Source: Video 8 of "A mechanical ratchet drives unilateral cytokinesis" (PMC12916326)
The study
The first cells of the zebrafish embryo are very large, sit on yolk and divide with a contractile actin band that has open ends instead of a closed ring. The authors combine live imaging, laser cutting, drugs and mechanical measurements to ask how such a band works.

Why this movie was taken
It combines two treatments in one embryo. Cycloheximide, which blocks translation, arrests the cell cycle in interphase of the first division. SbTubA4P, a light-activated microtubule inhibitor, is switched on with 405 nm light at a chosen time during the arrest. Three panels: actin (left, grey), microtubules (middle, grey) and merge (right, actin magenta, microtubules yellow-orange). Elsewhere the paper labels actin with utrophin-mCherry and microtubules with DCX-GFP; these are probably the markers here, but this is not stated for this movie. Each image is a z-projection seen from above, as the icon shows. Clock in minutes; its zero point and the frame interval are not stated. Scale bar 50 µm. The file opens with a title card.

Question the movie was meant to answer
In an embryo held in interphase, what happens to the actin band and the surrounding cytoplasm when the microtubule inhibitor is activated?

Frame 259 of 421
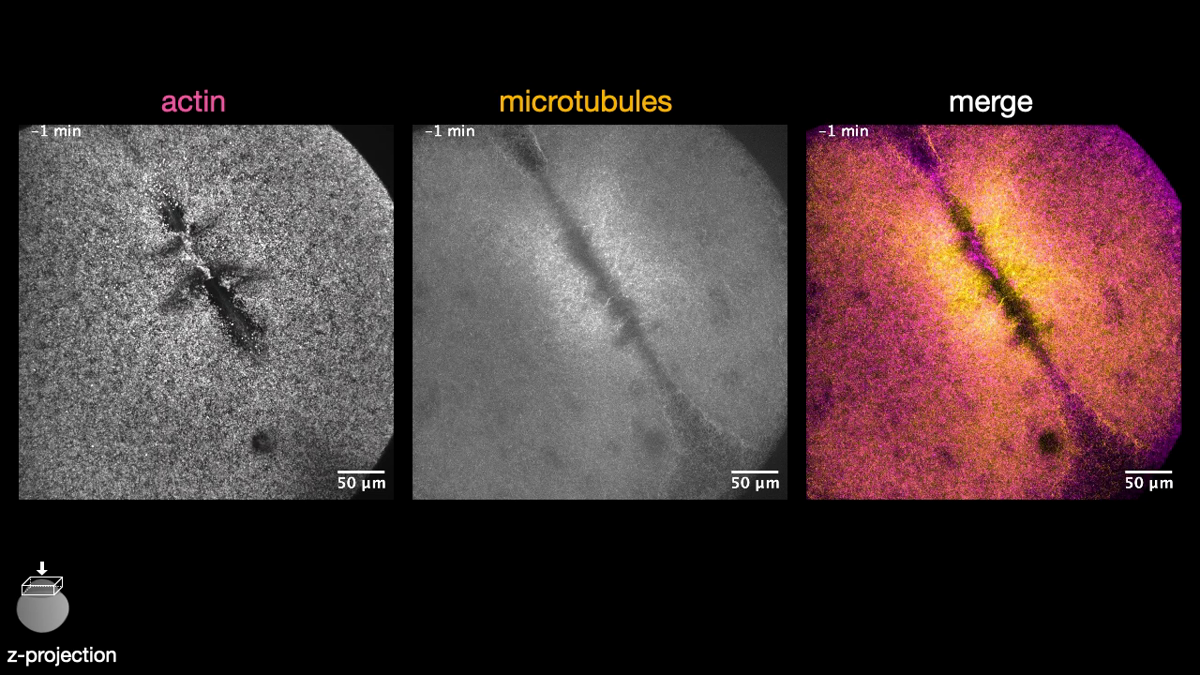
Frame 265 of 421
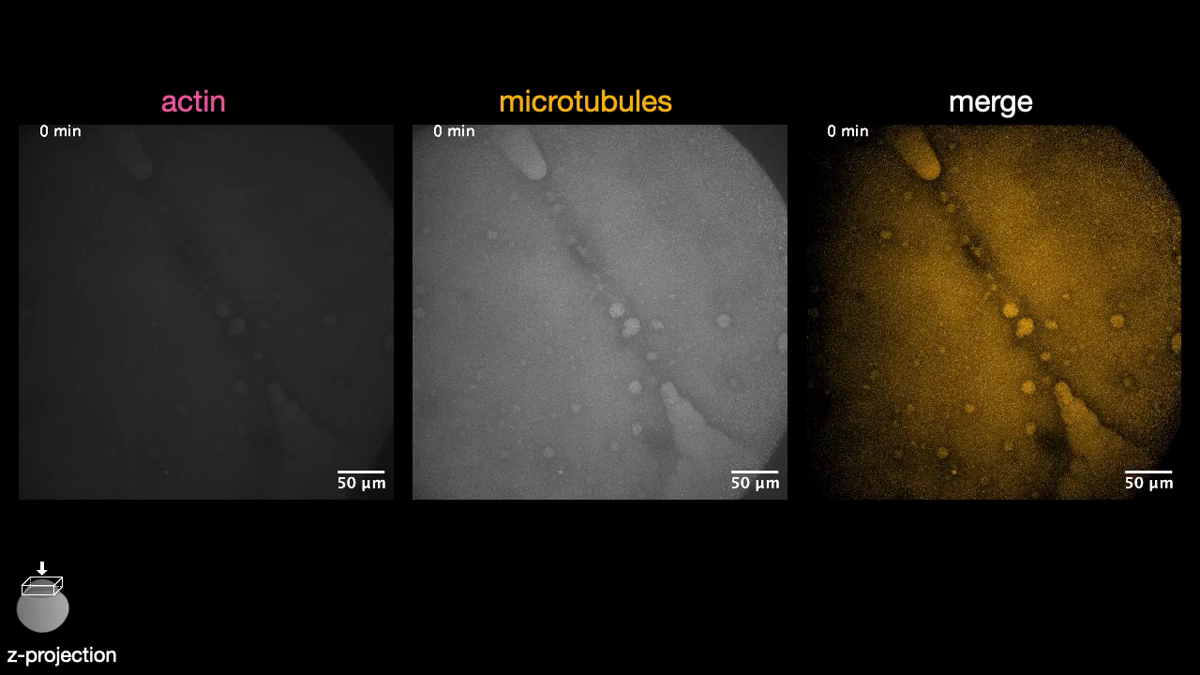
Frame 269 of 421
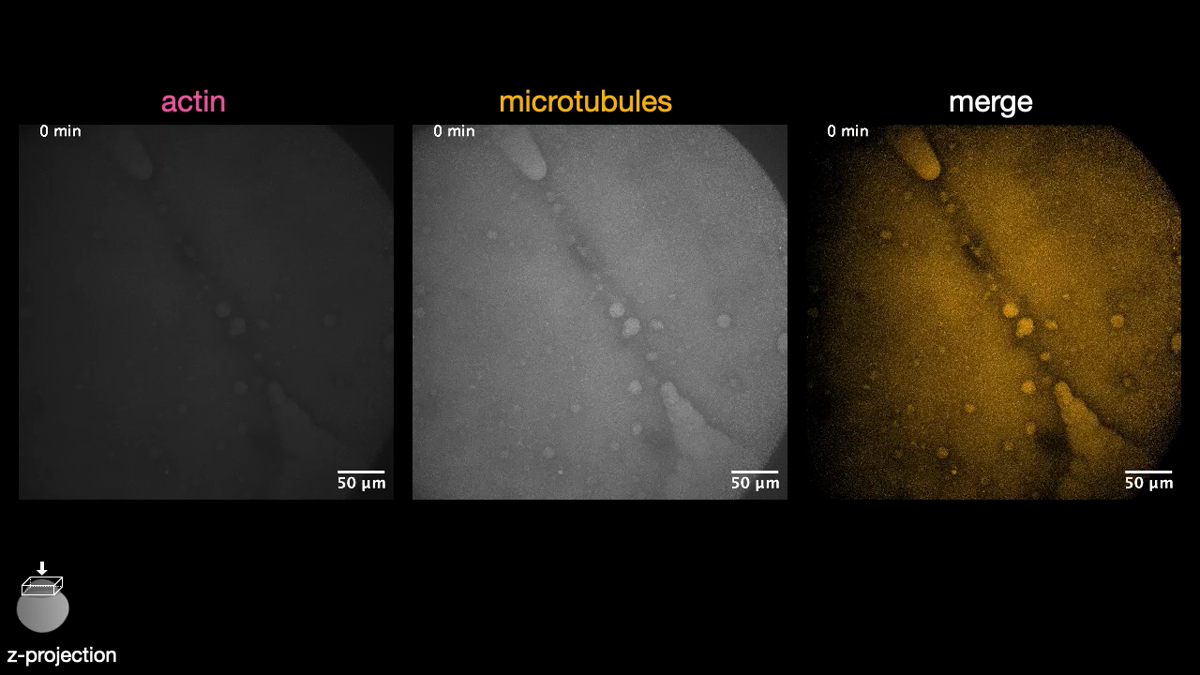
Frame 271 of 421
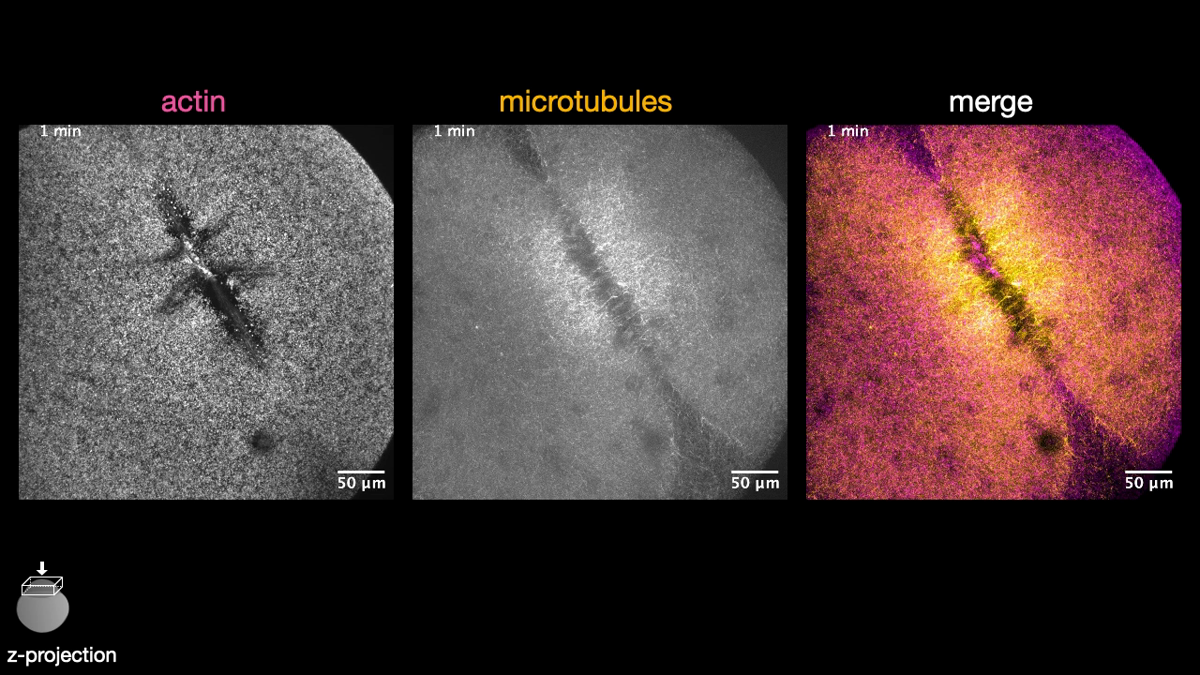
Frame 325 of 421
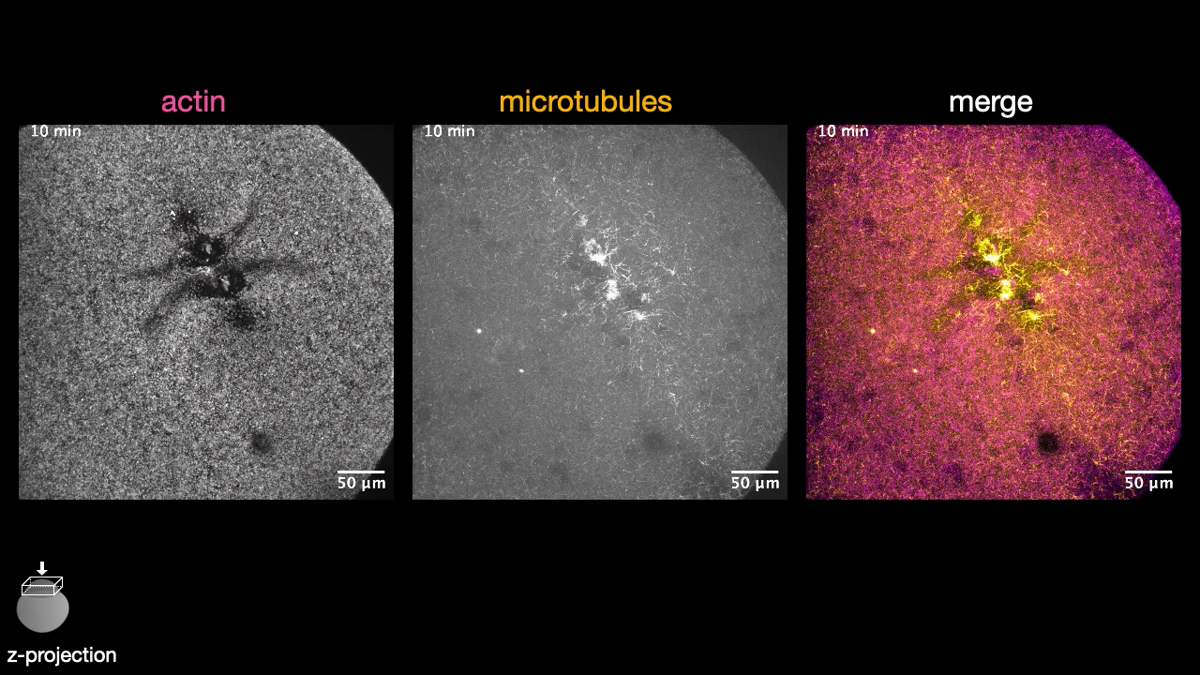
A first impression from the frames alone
Cytoplasm flows back while many microtubules remain, suggesting a threshold loss of stiffness. Seen: by 4 min the far cleft is nearly filled and the first has narrowed, yet dense strands still fill the middle flanks and short strands persist elsewhere. Most refilling is over by 10 min, before the slower loss of remaining filaments. Inference: the cytoplasm may lose its ability to hold shape once long or connected microtubules break, as in a network losing percolation, and not in proportion to total microtubule mass. Local loss at the clefts ahead of the middle is an alternative.

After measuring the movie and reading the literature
Cytoplasm flows back before central microtubules disappear
In one arrested fish egg, switching off microtubules made both visible indentations at the ends of the division band fill within minutes while microtubule strands near the centre were still bright, but the movie cannot tell whether stiffness fails at a threshold or simply fades with the surrounding microtubules.

What cannot be settled comes first. The threshold idea needs local stiffness, a light-dose series and a true measure of microtubule polymer; none exists for this movie. The one test available, whether each indentation refills in step with microtubules beside it, depends on the baseline chosen.

What is seen is narrower and holds. In one embryo, 2 of 2 visible clefts at the band ends fill after the inhibitor is activated while dense strands persist at the centre. The upper-left cleft halves in area in 2.5-2.9 min and the lower-right in 5.0-5.3. Central strand density is near maximal at 4 min and less than half by 10. The field is steady and actin texture unchanged, and the upper-left floor brightens in absolute terms. Three qualifications apply. The clefts had lost 18-24% of their peak area before activation. In the actin channel the upper-left deficit was already gone by -1 min. About a third of the lower-right contrast change is dimming around it.

Microtubule signal is lost unevenly: far cytoplasm first, centre late, under all six baselines. That agrees with the paper's view that bulk asters stiffen the cytoplasm. Local timing is less clear. The upper-left cleft leads its neighbouring haze under 6 of 6 baselines, the lower-right under 5 of 6, and under one choice haze beside the lower-right fades no earlier than the centre. The lead would suit a threshold. It would equally arise if the label moves onto surviving microtubules and hides early loss, which the rise in strand texture after an inhibitor suggests (inference). Smooth softening could also let the clefts relax before polymer is gone (inference).

Other movies help little with the mechanism. None repeats cleft refilling. Video 4 repeats the order of bulk before central loss, but its band visibly retracts only as central strands vanish, which goes against treating those strands as mechanically idle. In Video 13 the furrow deepens while central texture persists, but bulk intensity does not show a clean loss. Video 6, without inhibitor, keeps its wedge for 49 min.

The paper reports the flow-back and pictures a persisting central strip in Fig. 2d; Fig. 3b skips the refilling minutes. New here is timing in one embryo. Bead rheology beside each cleft during the first five minutes, over several light doses, would decide.

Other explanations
1. Connectivity threshold (about 18%). For: UL area is down 28% at 2 min with local haze at its peak, and 2 of 2 clefts lead local haze under most baselines. Against or neutral: the largest connected central component is only 2-11% of mask pixels throughout, with no visible break-up (resolution-limited); and DCX-GFP moving onto survivors could hide early loss (inference: strand texture rises after an inhibitor).
2. Smooth local softening: a sub-case of the best explanation, not separable from 1. Relaxation may finish before polymer loss even if stiffness falls smoothly (inference). Against: the baseline dependence for LR.
3. Changed driving force through RhoA/actomyosin (about 13%). A referee raises this link. For: the actin patch changes shape in the same minutes. Against: clefts fill instead of deepening. Not tested.
4. Continued pre-drug recovery or imaging effects (about 8%). For: 18-24% pre-drug shrinkage, UL already level in actin, part of LR contrast is dimming. Against: at least ninefold faster peak loss, no drift or focus change.
Unassigned: about 6%.

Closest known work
NEAREST: PMC12916326 (opened). Same flow-back in the same movie, same bulk-aster account, and central persistence pictured in Fig. 2d. Left as new: minute-by-minute cleft timing against regional microtubule signal in one embryo, and the pre-drug recovery.
PMC13640693 (opened by search terms): frog extract cytoplasm as an F-actin-dependent gel, fluid at the midplane; same regional softening idea, different polymer.
PMC13351913 (opened by search terms): simulated F-actin asters whose rigidity follows distance from a percolation threshold; states that connectivity is neither required nor sufficient for resisting force, which weakens a simple reading.
PMC8055543 (abstract only): rigidity percolation in zebrafish tissue, not cytoplasm.
PMC12979205 (abstract only): microtubule partitioning of embryo cytoplasm.

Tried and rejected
Withdrawn from my first report: that refilling 'follows local bulk loss and ignores' the central strands (baseline-dependent), that half the LR contrast loss is dimming (about a third), and that Video 13 repeats bulk-before-centre loss by measurement. In Video 13 bulk intensity falls before activation, drops briefly, then rises to above its level at -0.5 min, central intensity drops at once (128 to 113), and only central texture persists.
Rejected methods: texture or strand number as polymer mass (both rise after inhibition); block matching; strand length beside clefts (too sparse); automatic Video 4 band length. Videos 7 and 10 not opened. Five literature searches, limited.

